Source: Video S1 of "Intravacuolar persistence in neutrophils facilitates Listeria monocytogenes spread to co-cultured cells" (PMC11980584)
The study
The authors infect bovine neutrophils (PMNs) ex vivo with Listeria, follow the bacteria inside them, and then place the infected PMNs on a bovine macrophage cell line (BoMac).

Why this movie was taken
To watch live contacts between infected PMNs and BoMacs. PMNs were infected for 6 h with GFP-expressing wild-type Listeria (green), then seeded on confluent BoMacs expressing Lifeact-TagRFP (actin, red) in gentamicin-containing medium. PMN actin is unlabelled. Nuclei of both cell types are stained with Hoechst (apparently the cyan). The paper tells cells apart by shape: PMNs small, round to ameboid; BoMacs larger with oval nuclei and abundant cytoplasm. The file joins several separate confocal sequences end to end, each labelled with its figure panel (first 6E, last S8E); the field changes and the clock can restart between them. Z-stacks were taken every 10 or 15 min, starting at 30 min or 4 h of co-culture; in the 4 h series PMNs had just been washed off. Printed clock: co-culture time. Scale bar 10 µm.

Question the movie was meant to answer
How do BoMacs, PMNs and bacteria interact over time, and where do the bacteria end up?

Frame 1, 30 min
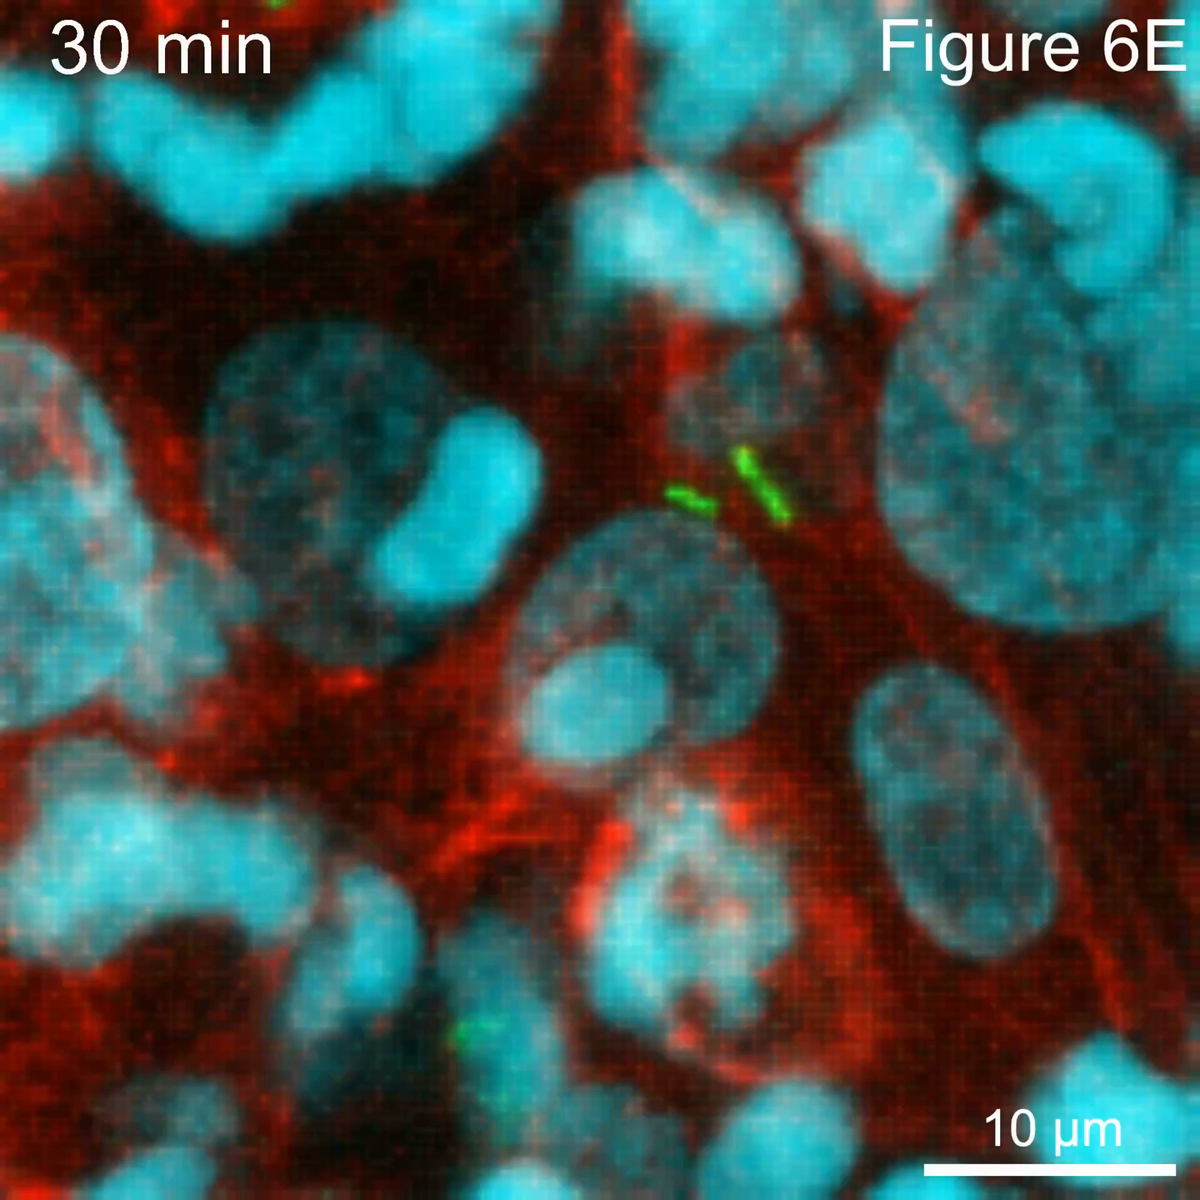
Neutrophils carrying live Listeria have just settled on a macrophage layer, and the experiment asks whether the bacteria stay in the short-lived neutrophils, die, or pass into the macrophages. PMNs are recognisable by compact, lobed or curved nuclei with dense chromatin that stains strongly with Hoechst. BoMacs have larger, oval, paler nuclei. Only BoMacs express Lifeact-TagRFP, so labelled actin reports the macrophage's response: ruffles, phagocytic cups, or, if Listeria reaches the macrophage cytosol, ActA-driven actin clouds and tails. From other work, Listeria escapes phagosomes using listeriolysin O. Gentamicin kills mostly extracellular bacteria, so transfer should favour protected routes, such as uptake of an infected PMN or direct cell-to-cell spread.

At 30 min contact is already extensive, with many PMN nuclei lying against or over BoMac nuclei. BoMac actin fills a rounded body around one densely stained, ring-like nucleus with short projecting arms, and also overlaps its middle. This nucleus covers about 43 µm², against 25 to 36 µm² for isolated compact PMN nuclei here. It resembles a prometaphase chromosome rosette (PMC5832872), so it is probably a BoMac rounding up to divide; a PMN gripped or engulfed by a macrophage is the alternative. Two GFP-positive rods lie beside a small, pale, bilobed nucleus, the longer perhaps a dividing pair, and weaker GFP overlaps a PMN-like nucleus farther off. The two rods have no clear BoMac actin coat or tail. Because PMN borders are unlabelled, their host cell remains uncertain.

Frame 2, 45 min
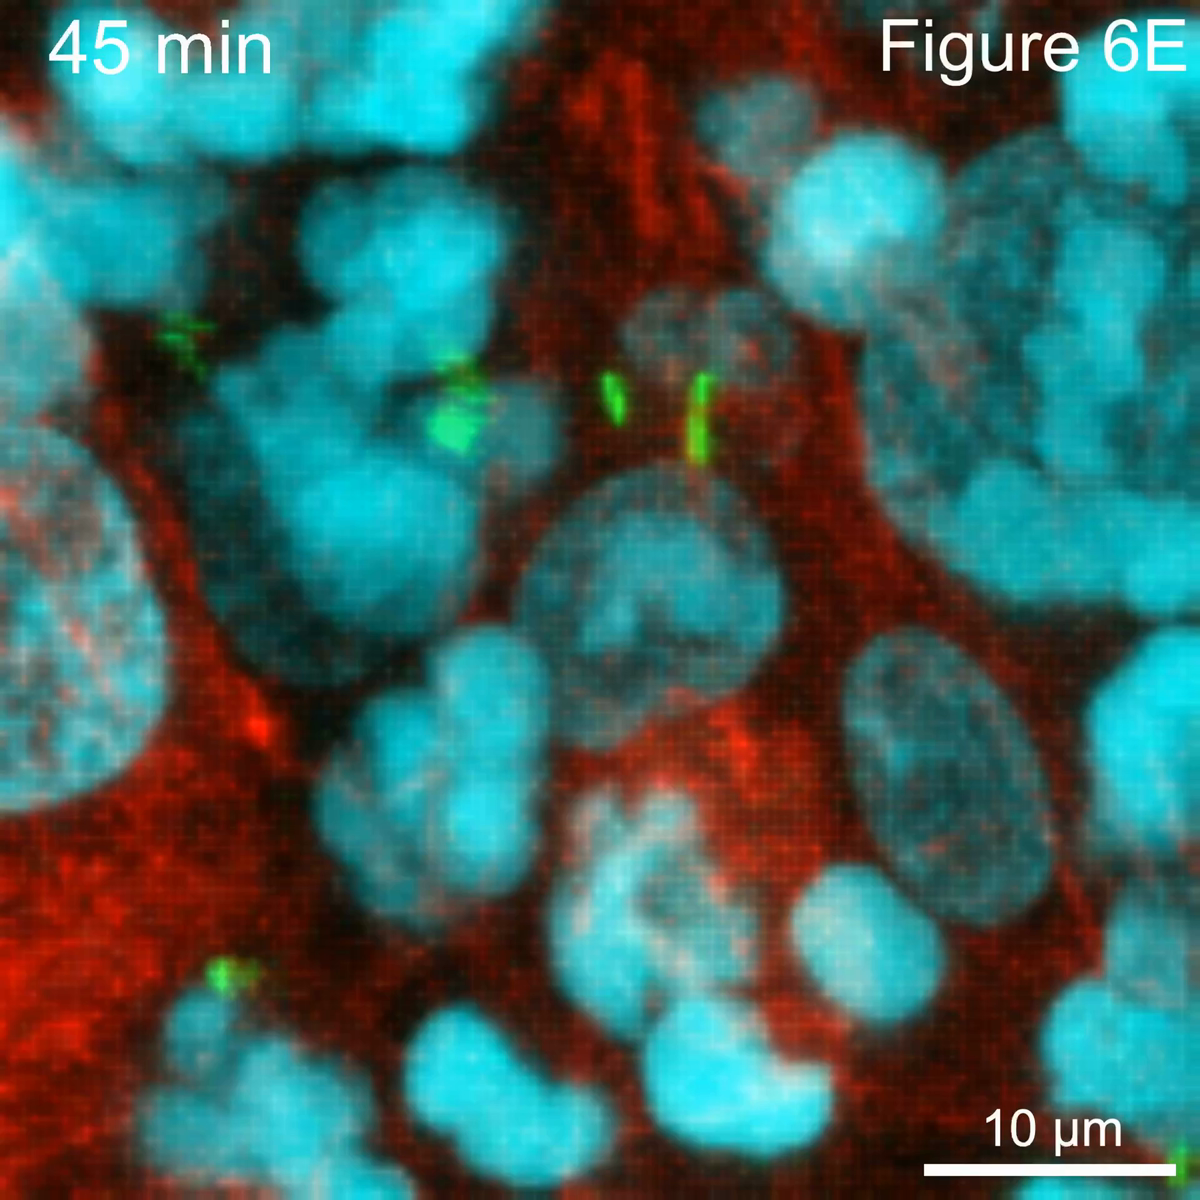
Unengulfed neutrophils are still crawling over the macrophages and carrying Listeria with them, while the BoMac nuclei barely move. PMN nuclei have rearranged within 15 min, and multilobed nuclei now cover a neighbouring BoMac nucleus. A compact GFP cluster and a weaker group lie beside them where there were none before. Arrival inside migrating PMNs is more likely than growth, since Listeria typically needs about 40 min or more to double.

The two rods near the pale bilobed nucleus have turned and shifted a few micrometres, roughly together with that nucleus. That suggests one shared host, possibly a PMN, though its border is unseen. They still lack clear actin clouds or tails, so ActA-driven movement has no support here.

The ring-like nucleus keeps its arms and now lies about 14 µm from the BoMac nucleus above it, up from about 10 µm. BoMac actin has lost its dense band along one side but still fills the rounded body, which fits the cortex of a mitotic BoMac. A phagocytic cup remodelling around a PMN would also explain the lost band.

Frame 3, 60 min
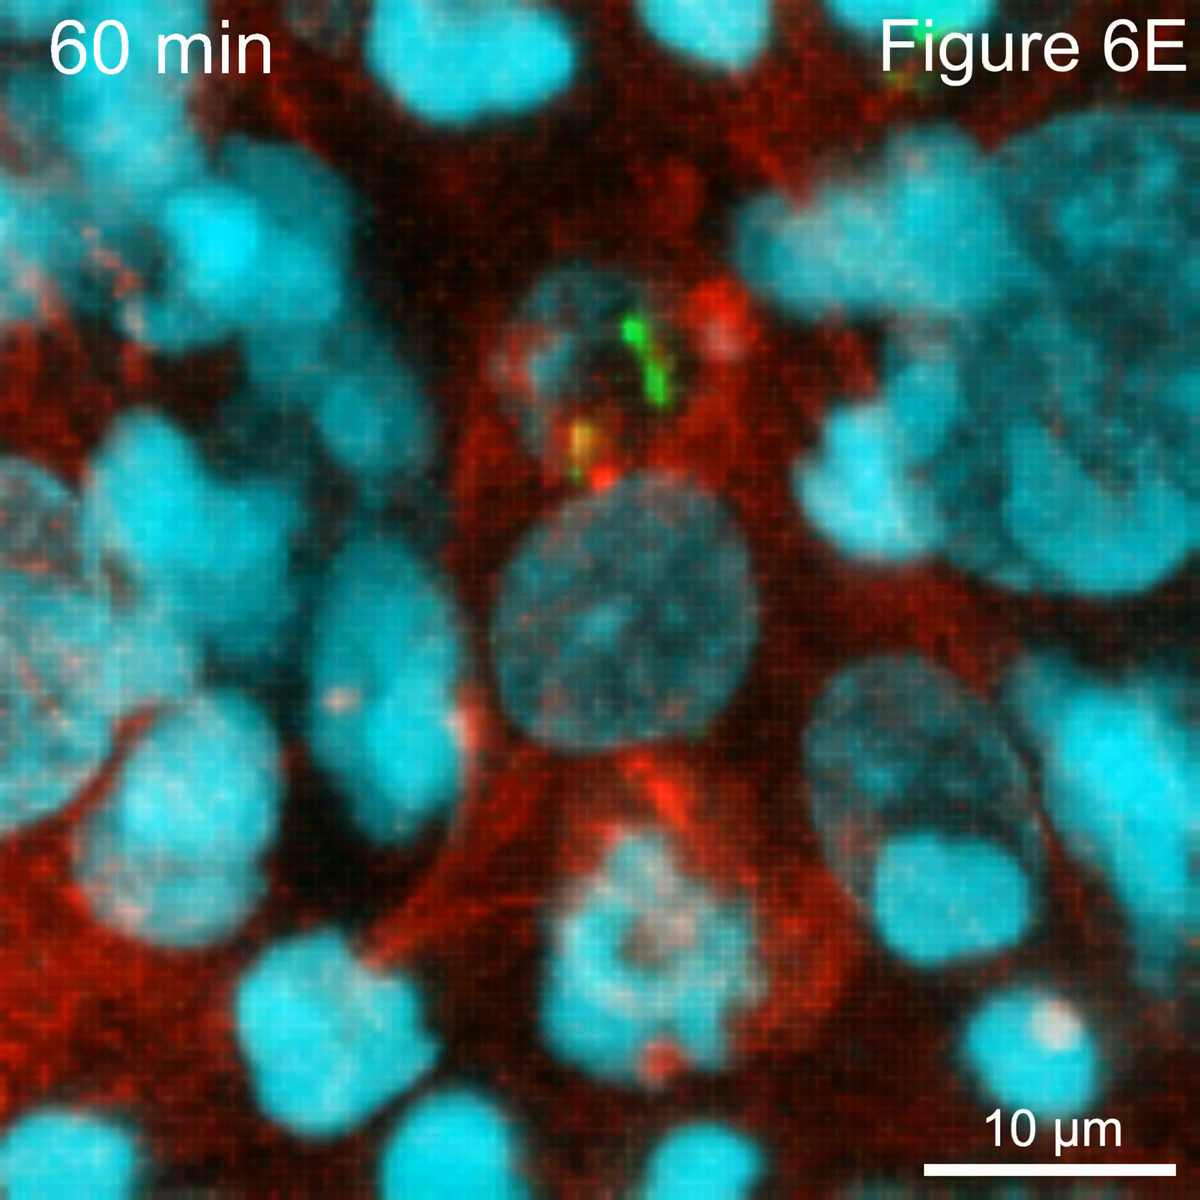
A macrophage now appears to be handling a neutrophil that carries Listeria. The pale PMN-like nucleus beside the two bacteria has become a curved, broken outline around a Lifeact-poor space, and the brighter, two-part rod lies in that space. New BoMac actin patches stand around this unit. This strengthens the shared-PMN interpretation and fits phagocytic uptake of the cell together with its bacteria, a route that would shield them from gentamicin. The nucleus was already pale at 30 min, so uptake may have begun earlier, with actin now gathering on a formed phagosome. Its faint staining could mean a dying PMN or simply a different depth.

The second bacterium is dimmer in GFP and overlaps strong Lifeact signal. That could be macrophage membrane folding over it or early actin recruitment in BoMac cytosol; no tail supports escape.

The ring-like nucleus stays closed around a small centre, with BoMac actin over and beside it, as expected of a prometaphase BoMac that has not yet aligned its chromosomes. A held PMN remains possible. Elsewhere free PMNs have moved, and the GFP clusters that arrived with them at 45 min have gone, supporting transport by migrating PMNs over rapid growth.

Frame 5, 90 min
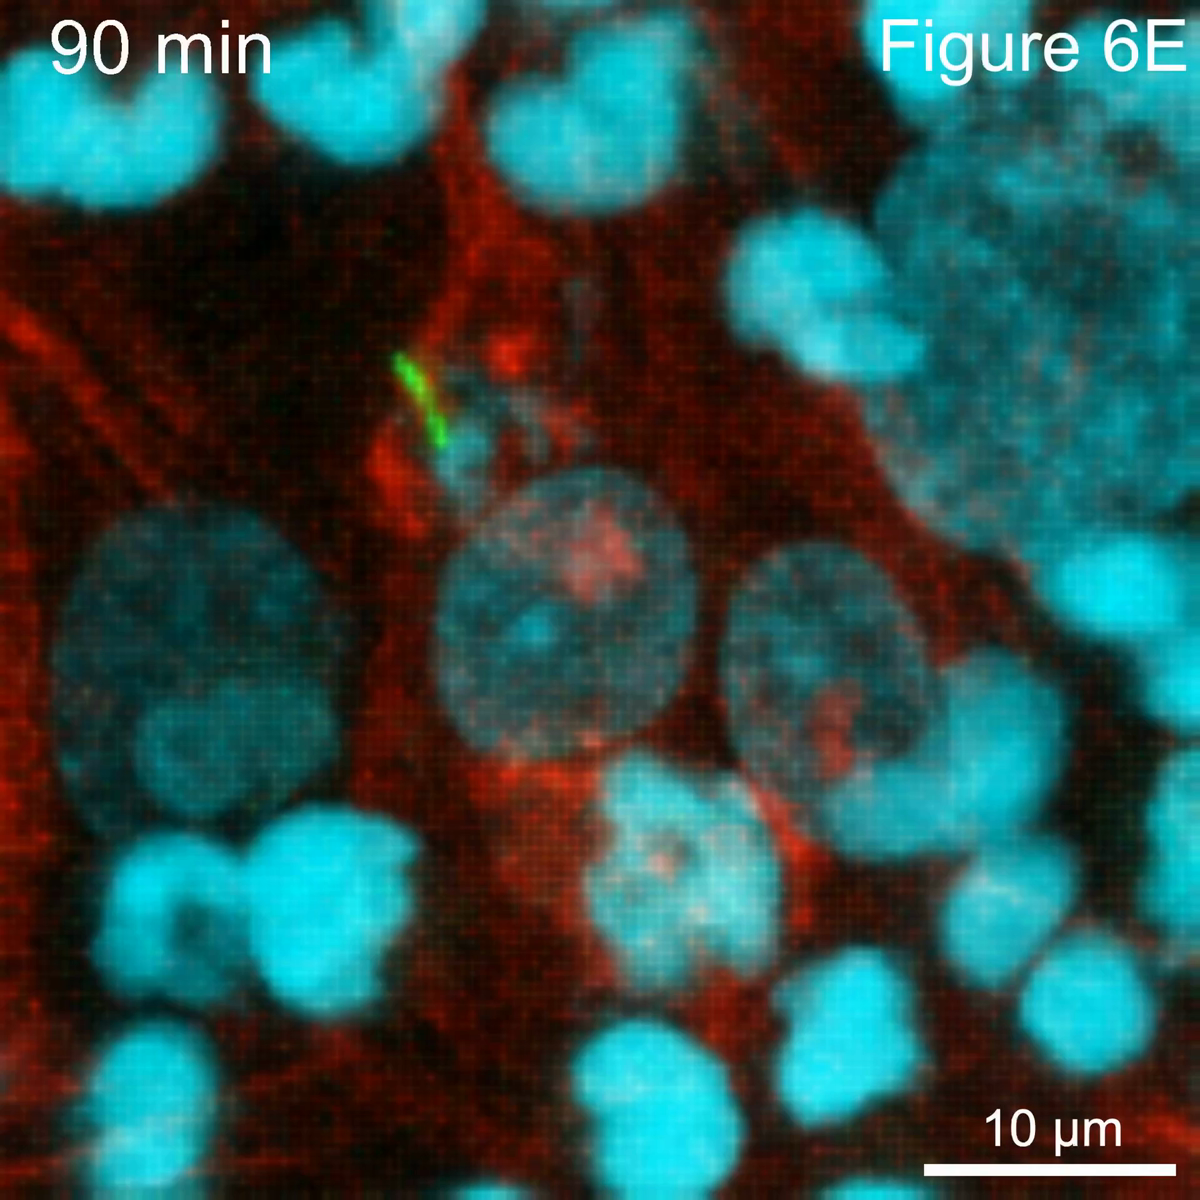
The Listeria-carrying neutrophil now looks as if it is being dismantled within the macrophage, while the bright bacterium persists. By 75 min its curved nucleus had broken up, and by 90 min only small, faint Hoechst-stained pieces remain among BoMac actin patches. That favours death and digestion of an engulfed PMN over a mere change of depth, though enclosure is still inferred.

The rod moved 5 to 6 µm from the middle of this unit to its edge by 75 min, then about 4 µm back toward the BoMac nucleus, and it now lies with one end against a nuclear fragment and the other reaching beyond the debris. It has stayed 3.5 to 3.8 µm long since 30 min, so it has not visibly grown over an hour. Retained GFP suggests it is intact. Lifeact gathers nearby but forms no tail, so escape into BoMac cytosol is possible but unproven. The dimmer bacterium is no longer detectable; it may have been degraded or left the imaged depth.

The ring-like nucleus keeps its arms and stays about 12 µm from the BoMac nucleus above it from 75 to 90 min. If it is a mitotic BoMac, it has spent an hour without reaching anaphase, so division may be stalled; in other cells strong imaging light prolongs mitosis (PMC10620154). Free PMNs continue to migrate.

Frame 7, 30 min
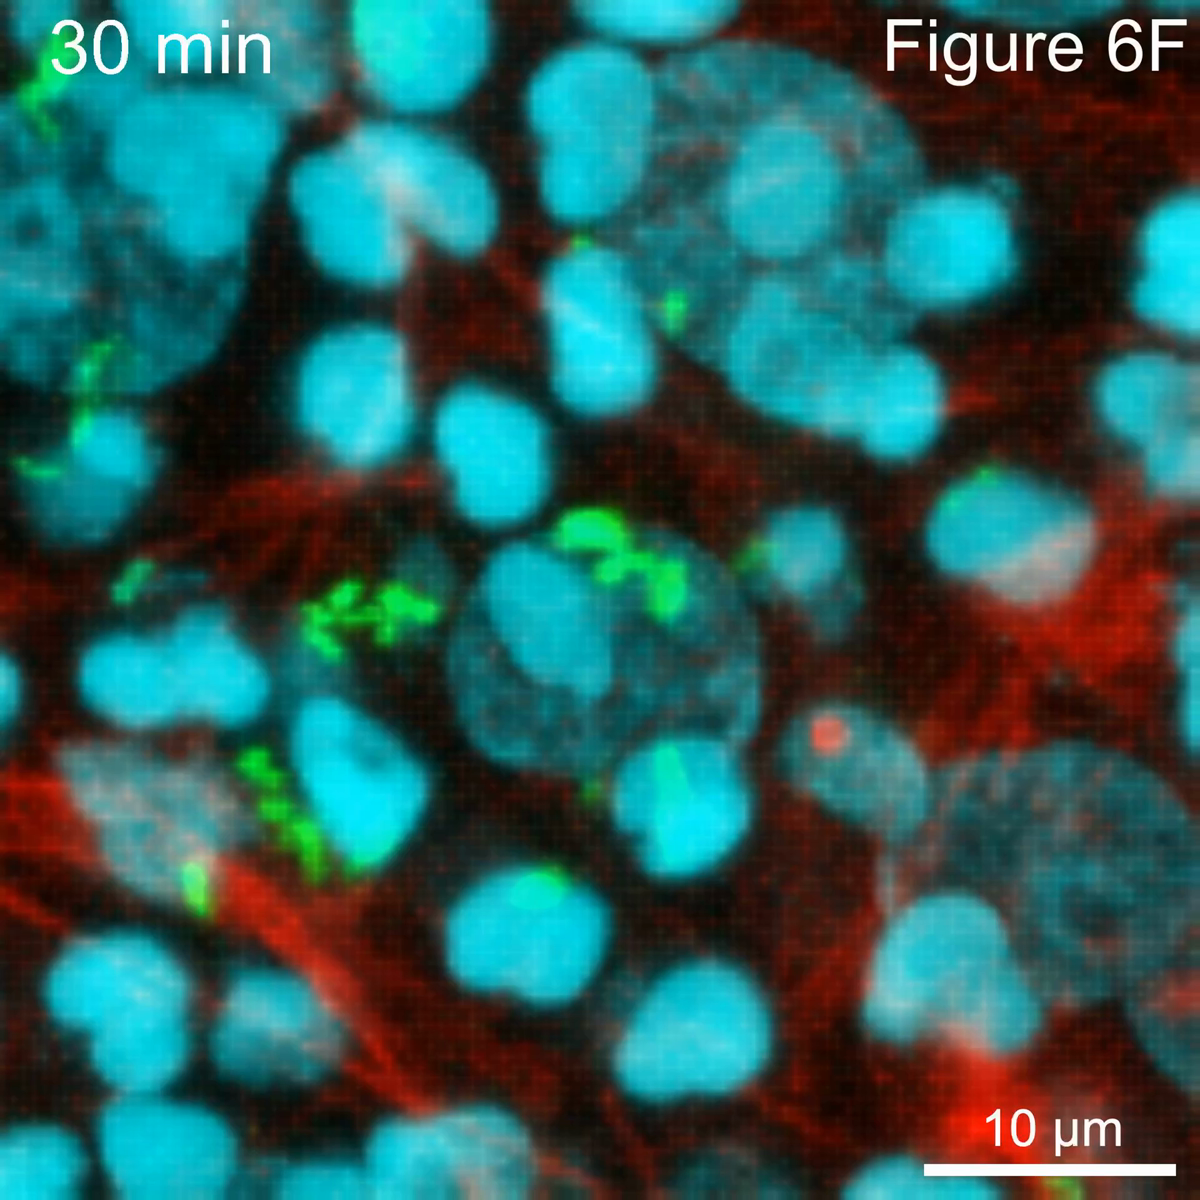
By 105 min in the first field, one Listeria had outlasted its neutrophil's nucleus. The Hoechst-stained remnants were almost gone, while the bacterium still held its GFP. It had swung round and settled about 4 µm deeper, against the BoMac nucleus and among Lifeact patches, probably carried there by a remodelling phagosome. Its two segments differ in brightness, so it may be dividing or tilted. Lifeact touches its dimmer end without forming a tail, so escape to the cytosol stays unproven. The ring-like nucleus was still whole and never formed a metaphase plate or split, which fits a stalled mitotic BoMac; an engulfed PMN that resists breakdown remains possible.

The movie then restarts at 30 min in a new field, so the greater bacterial load is not growth over this interval. Here Listeria form dense clumps, mostly beside or over PMN nuclei in Lifeact-poor spaces, probably inside unlabelled PMN cytoplasm after multiplying or accumulating during the 6 h infection. One clump overlies a BoMac nucleus next to a PMN nucleus, but no actin coat marks entry into macrophage cytosol.

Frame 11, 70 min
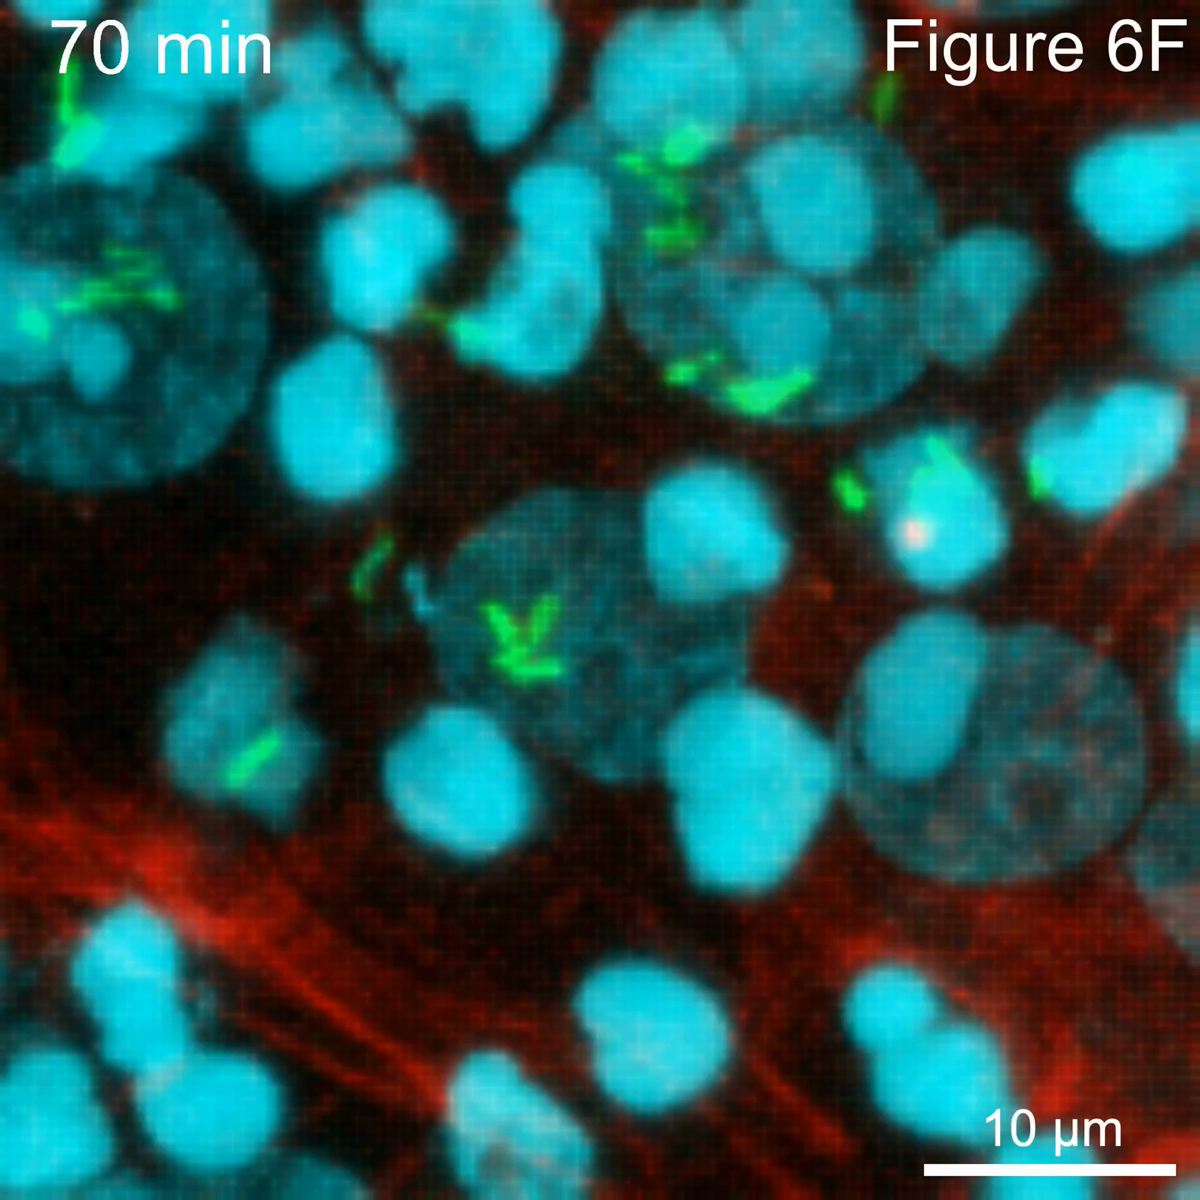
A macrophage probably internalised a Listeria clump during this interval, using a short burst of actin. The clump beside the central BoMac nucleus first lay next to a pale, PMN-like nucleus. Lifeact appeared between it and the BoMac nucleus at 40 min, then filled a rounded body about 6 µm wide under the rods at 50 min. By 60 min that actin was gone and the rods lay spread over the nuclear edge, where they still hold GFP at 70 min. This sequence fits a phagocytic cup or ruffle dismantled after closure; actin flashing around an existing phagosome is an alternative. No tails support cytosolic escape.

The pale PMN-like nucleus is gone, leaving small Hoechst-stained pieces, perhaps nuclear debris or bacteria that lost GFP. A dimmer rod lies apart.

The clump that overlay this BoMac nucleus at 30 min was gone by 50 min, as were the adjacent PMN nuclei, so it was probably riding in a migrating PMN.

